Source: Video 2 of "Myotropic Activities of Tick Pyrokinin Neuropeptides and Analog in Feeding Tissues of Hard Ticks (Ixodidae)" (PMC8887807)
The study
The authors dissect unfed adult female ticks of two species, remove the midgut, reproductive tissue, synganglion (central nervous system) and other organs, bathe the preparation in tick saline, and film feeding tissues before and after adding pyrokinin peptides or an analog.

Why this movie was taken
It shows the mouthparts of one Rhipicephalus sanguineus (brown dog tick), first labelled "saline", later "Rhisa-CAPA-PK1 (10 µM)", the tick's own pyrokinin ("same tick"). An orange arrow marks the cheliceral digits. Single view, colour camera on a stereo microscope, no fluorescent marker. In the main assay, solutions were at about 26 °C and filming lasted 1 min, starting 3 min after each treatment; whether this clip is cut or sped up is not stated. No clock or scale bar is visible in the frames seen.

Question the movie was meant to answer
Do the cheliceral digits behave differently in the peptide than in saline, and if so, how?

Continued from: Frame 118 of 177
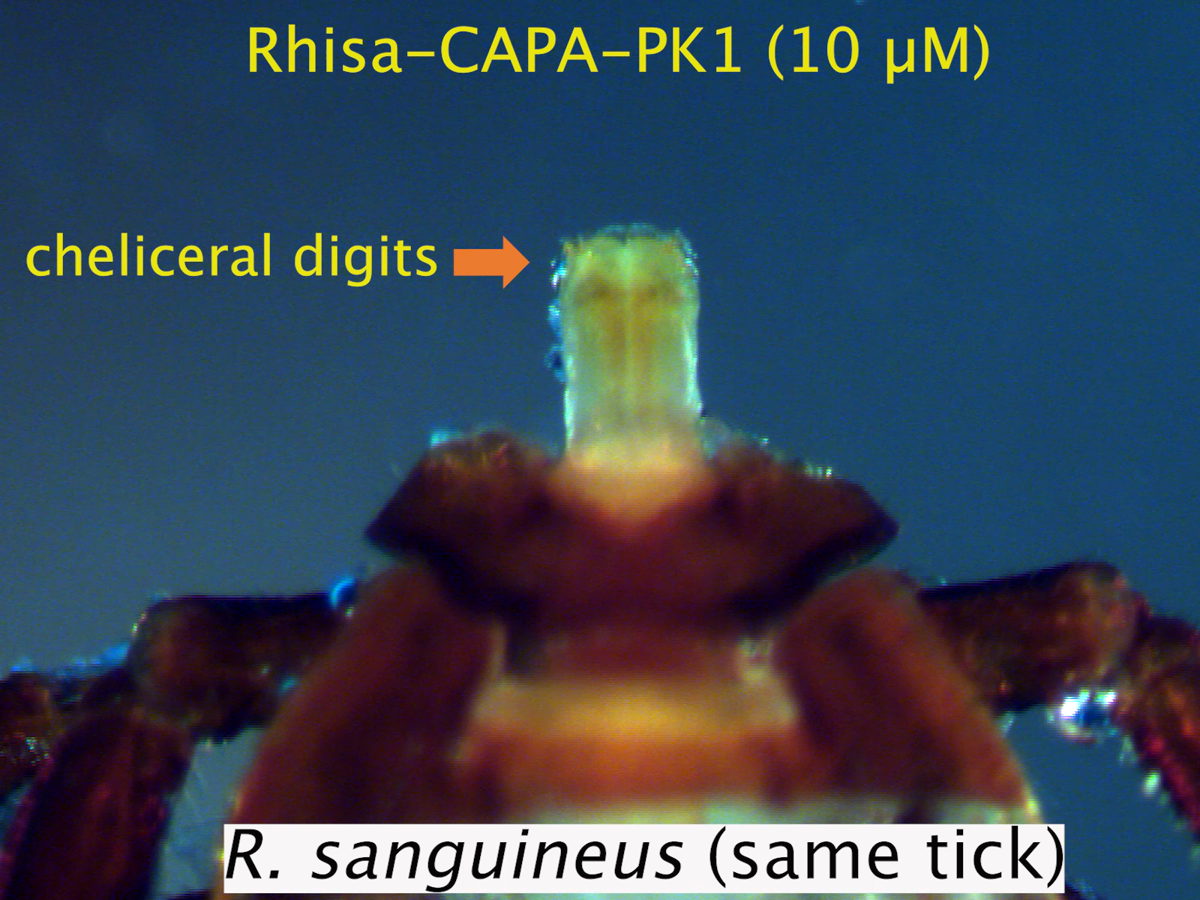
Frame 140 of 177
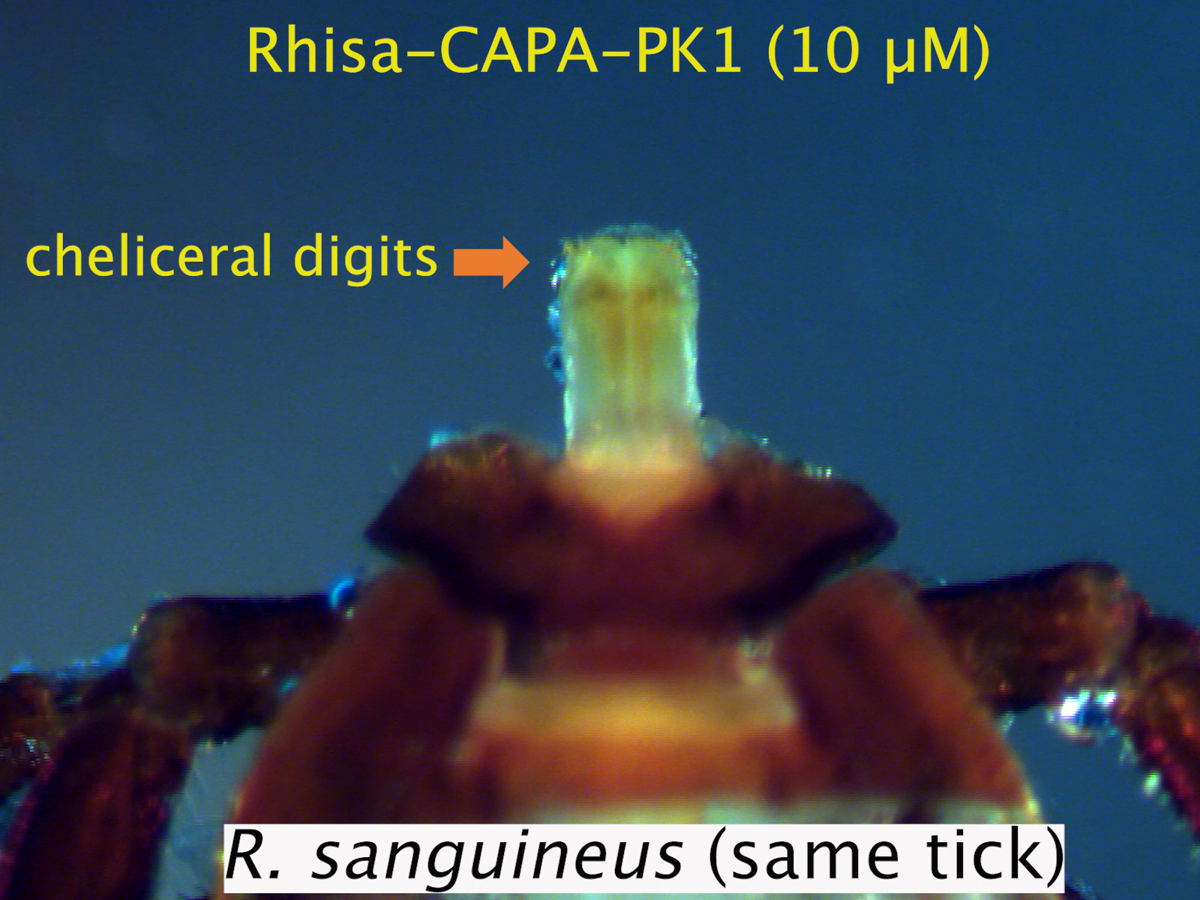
Digit twitching continues in Rhisa-CAPA-PK1 and now clearly involves both chelicerae. The arrow-side digit swings outward about four times, near frames 122, 128, 135 and 138, with its widest swing at 128. Just afterward, near frame 130, the partner digit makes its own largest outward move. The paired dark marks just behind the tip, probably hardened digit bases or tendon attachments, shift much less than the digit's outer edge, as expected for parts close to the hinge.

The two sides moving at different moments supports separate muscles being excited locally. A knock to the dish or a passing current would have displaced both digits, and probably the shaft, together. The peptide could be making each muscle or its severed endings more excitable, but the movie reports only the motion, not the receptor that starts it. The squared tip returns after every twitch, so these brief contractions ride on an unchanged posture.

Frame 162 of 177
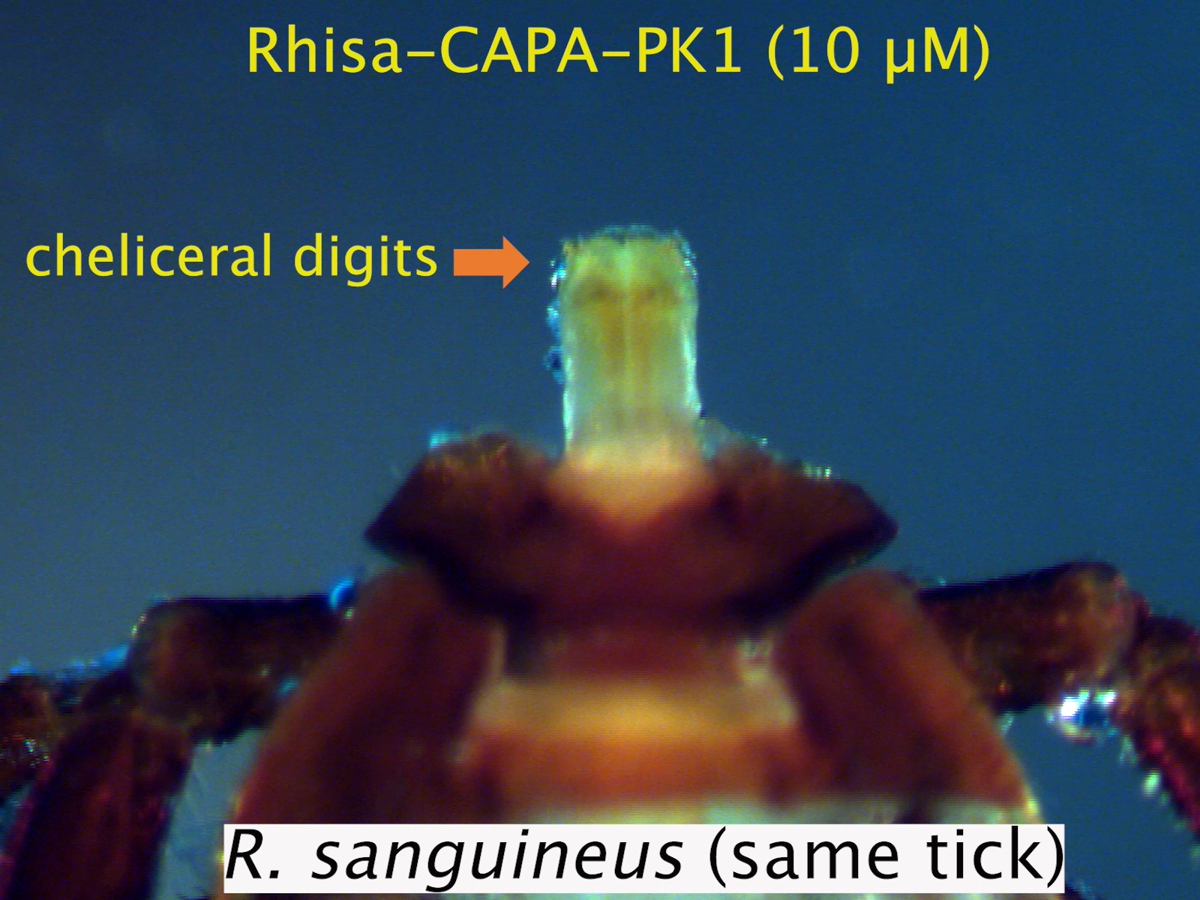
Both digits still twitch in Rhisa-CAPA-PK1, and here they sometimes move together. Near frames 145 and 148 the arrow-side digit and its partner each swing outward in the same frame. Later in the stretch the arrow-side digit sits slightly inward for short spells, near frames 151, 157 and 161, and the partner moves outward once more, near frame 159.

Occasional agreement between sides could be chance, since over earlier intervals they mostly moved at different times, or it could mean a shared peripheral influence, such as peptide reaching both muscles. It does not require a surviving central rhythm. The swings remain about 1% of the shaft's width and have not grown with longer exposure, so tension is neither building up nor clearly fading as it might if the receptors were desensitizing strongly. The shaft stays straight and keeps its length, again placing the action in the digit muscles.

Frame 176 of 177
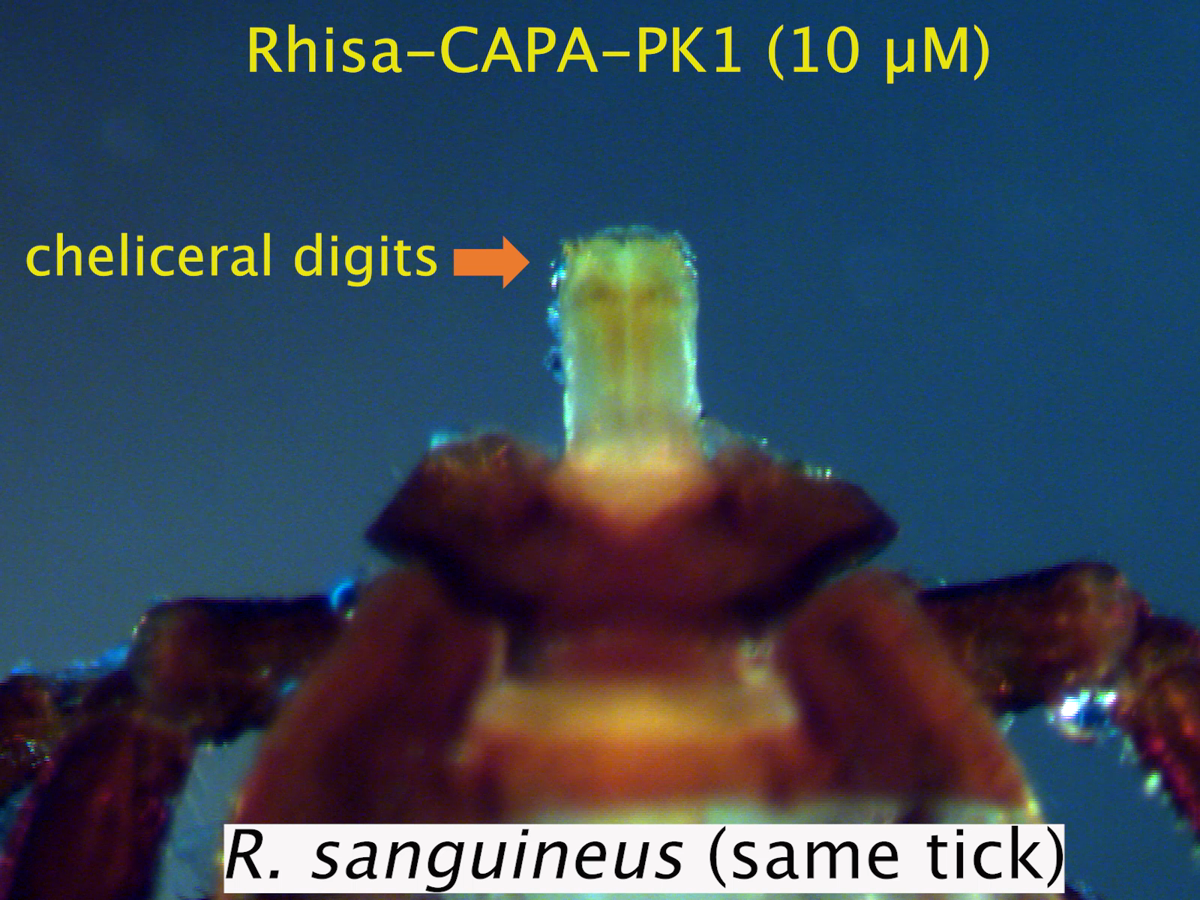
The arrow-side digit is still twitching as the recording ends in Rhisa-CAPA-PK1. It swings outward over frames 168–170 and once more at frame 175, returning by the last frames, while its partner makes no clear outward swing. By now the basis, shaft and legs have turned together by about 0.3° since the peptide view began, a slow passive shift that leaves the shaft's length and the squared tip unchanged.

Across the peptide view the arrow-side digit made roughly fifteen small outward swings at irregular intervals, with fewer on the other side, and neither digit made any in saline. The motor system therefore went from rest to repeated weak contraction between the two views, which fits a pyrokinin action on muscle or its severed nerve endings. One tick, with an unseen solution change between, cannot exclude handling or delayed injury as the trigger. A mock saline change, an inactive peptide and a washout would separate these.

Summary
Tick cheliceral digits cut host skin when muscles in the cheliceral base pull on their tendons. With the synganglion removed, this preparation tests whether pyrokinin can drive those muscles peripherally. No clock is visible, so timing is by frame number.

In saline (frames 1–53) the motor system rested: the digits formed a compact, rounded end, and in no frame did either digit swing, while particles drifted past. The title card (frames 54–73) gives three minutes in 10 µM Rhisa-CAPA-PK1; the onset was not shown.

In peptide (frames 74–177) the same tick's digits formed a squarer, notched end and twitched repeatedly. The arrow-side digit made roughly fifteen small outward swings, each usually one to three frames long and irregularly spaced; its partner made fewer and weaker ones. The sweep was about 1% of the shaft's width. The shaft kept its length, and the basis and legs shared only a slow rigid turn of about 0.3°.

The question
Yes, the digits behave differently: they are still in saline and make brief, repeated swings in peptide. The swings are outward and rearward together, as a hinged digit pulled by its tendon should move, and are confined to the digits. They are too small to follow easily by eye but well above the stillness of the shaft and of the same digits in saline. Posture differs too: the end is about a tenth wider, mainly on the arrow side. That the peptide caused this is likely but not shown by one tick with no mock change or washout. In the companion movie (Video 4) an *Ixodes scapularis* digit likewise rests in saline and moves repeatedly in a pyrokinin analog, which supports the reading. The same group reports that pyrokinins contract feeding tissues of both species (PMC9272880), probably referring to this study, so it is not independent evidence. The swing rate per second cannot be given, because the playback speed is unknown and about a quarter of the frames repeat the one before.

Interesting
First, the two digits mostly twitch independently. In peptide their sideways movements show almost no correlation, though both swung outward at frames 145 and 148. Separate muscles, each excited locally without a shared central command, would explain this. Confidence is moderate. Recording both muscles electrically in peptide, with and without blocking transmitter release, would test whether muscle or severed endings are the target.

Second, the arrow-side digit may also be under sustained tension. Its half of the tip is broader in peptide, while particles stuck to the shaft and the dark marks behind the tip, present in both solutions, keep about the same distance from the end. That argues against a large forward or backward tilt, but the mouthparts lie a few degrees differently and a slight roll remains possible. Confidence is low to moderate. Filming through peptide addition and washout without moving the tick would test it.

Third, the response seems confined to the digits: the shaft does not extend and the legs do not stroke. Digit muscles might carry more receptor or have better peptide access. Confidence is low. Receptor mapping across cheliceral and leg muscles, alongside an inactive peptide control, would help.

